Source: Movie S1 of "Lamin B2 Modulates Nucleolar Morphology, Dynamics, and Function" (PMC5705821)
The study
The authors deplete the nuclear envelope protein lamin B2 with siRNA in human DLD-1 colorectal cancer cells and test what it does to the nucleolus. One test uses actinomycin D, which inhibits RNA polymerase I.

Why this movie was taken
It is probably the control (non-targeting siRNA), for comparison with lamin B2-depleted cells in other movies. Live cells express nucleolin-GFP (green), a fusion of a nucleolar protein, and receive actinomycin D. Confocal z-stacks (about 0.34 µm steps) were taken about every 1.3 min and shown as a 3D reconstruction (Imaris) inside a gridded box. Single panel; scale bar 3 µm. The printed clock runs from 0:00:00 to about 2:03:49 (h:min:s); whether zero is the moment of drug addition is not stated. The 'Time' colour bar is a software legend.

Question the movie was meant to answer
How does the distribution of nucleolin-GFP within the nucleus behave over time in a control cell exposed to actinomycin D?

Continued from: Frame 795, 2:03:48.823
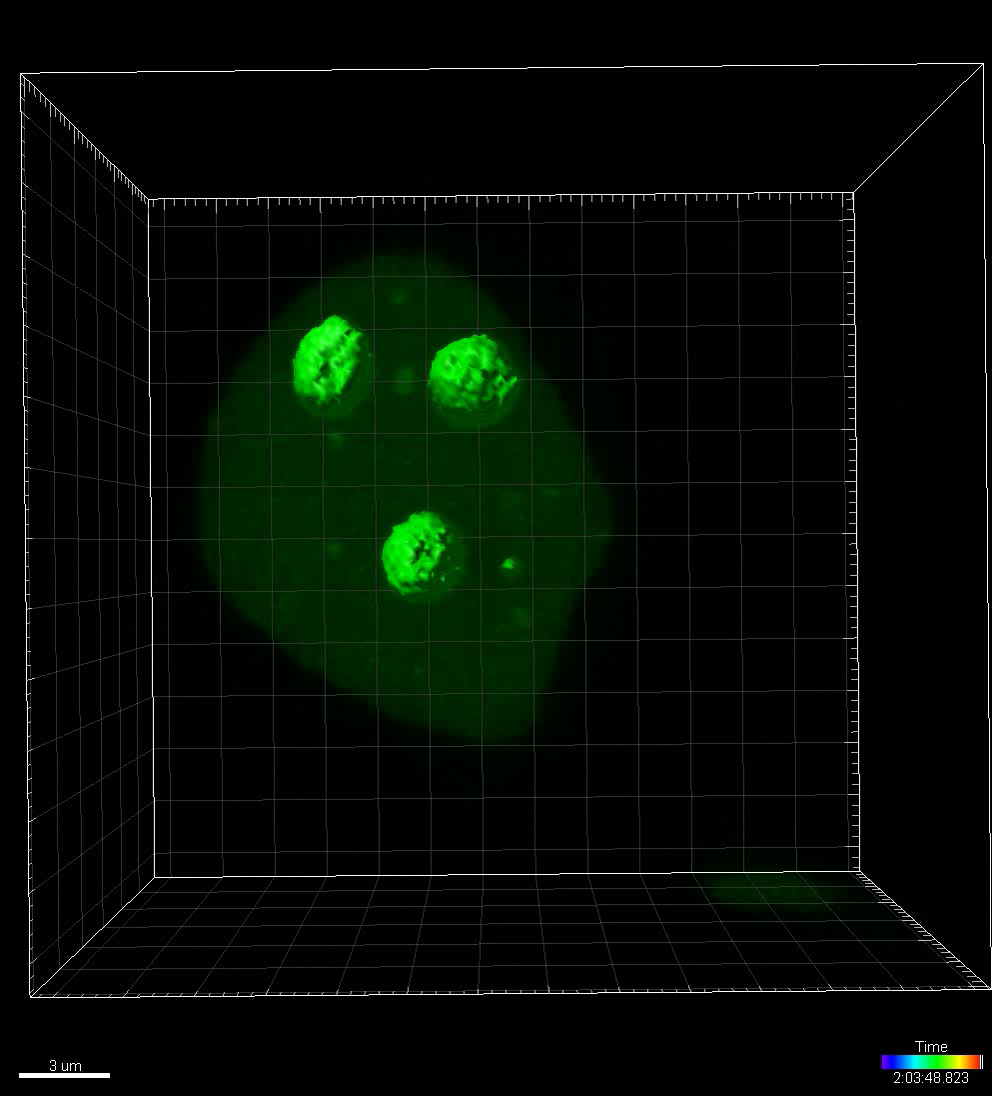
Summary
Nucleolin exchanges between nucleoli, where it serves rRNA synthesis, and a nucleoplasmic pool. In DLD-1 cells, low-dose actinomycin D lowers 45S pre-rRNA and nucleolin-GFP forms nucleoplasmic speckles (PMC6165600). Here, at 0:00, nucleolin-GFP filled two compact nucleoli, an irregular mass at the nuclear edge with a small companion body, and about 45 extranucleolar foci in a dimmer nucleoplasm. By about 0:10–0:16 the edge mass had become a compact, rounded nucleolus, probably as nascent rRNA declined, though transcription was not measured. The foci lost about three quarters of their bright area by 0:35, while the nucleoplasm dimmed by only 8%. They numbered about ten at 1:17 and were almost gone as bright bodies by 2:04, but faint patches remained at several of their sites. The three nucleoli stayed separate. Their bright surfaces shrank, yet with dim rims included they kept about 9–10 µm² each after the first quarter hour, so contraction beyond the early rounding is not shown. Pits opened and filled in them, so segregation is unproven. Meanwhile the nucleus turned, bent, shortened from about 18 to 15.5 µm and changed from a smooth oval to an angular shape, carrying nucleoli and foci together. The nucleoplasm never brightened; it dimmed steadily, by about a third.

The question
The movie answers it partly. Bright nucleolin-GFP goes from three nucleoli plus many scattered foci (0:00) to almost only the same three nucleoli (2:04), through progressive loss of foci at 0:16, 0:35 and 1:17. The irregular nucleolus rounds early (0:00 to 0:16), and no large-scale release into the nucleoplasm is evident. The early loss of foci outpaces the dimming of the nucleoplasm, so nucleolin probably left many of them. The late loss does not: sites, nucleoli and nucleoplasm fade together, as bleaching would produce. Whether nucleolin moved from foci into nucleoli is not shown, since no fusion was seen and the nucleoli did not grow. Two other movies of the study, probably of lamin B2-depleted cells though unlabelled, keep many irregular nucleolin bodies for about 30 and 60 minutes with 0–8% dimming, so persistence there would contrast with the loss here. The time of drug addition is unknown, there is no undrugged comparison, and essentially one cell was followed in each, so neither a drug effect nor a role for lamin B2 can be concluded.

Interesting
First, the edge nucleolus rounded within about 15 minutes, yet its companion stayed beside it for nearly two hours without visibly fusing. Intervening chromatin, or a different composition, may keep them apart. I am fairly sure of the non-fusion, unsure of the cause. Imaging a second nucleolar marker and labelled DNA, with photobleaching recovery of each body, would test this.

Second, the last extranucleolar sites kept their relative order and, after dropping out as bright grains, stayed about 1.2–1.3 times as bright as the nucleoplasm for 40 minutes, whereas most early foci left no clear patch. Perhaps a few sites hold nucleolin on persistent RNA- or chromatin-associated structures while the rest dissolve. Confidence is moderate. Raw intensities with a bleaching control, RNA labelling, and an RNA-binding-deficient nucleolin would separate binding loss from bleaching.

Third, the nucleus repeatedly bent, turned and became angular, and an early notch travelled along its margin as the nucleus slid past. Cytoskeletal forces, a neighbouring cell, or a softened nucleus could do this, or overexpression and light stress. I am confident of the shape change, but not of any link to actinomycin D. Labelling the lamina, perturbing actin or microtubules, and filming vehicle-treated cells would test it.

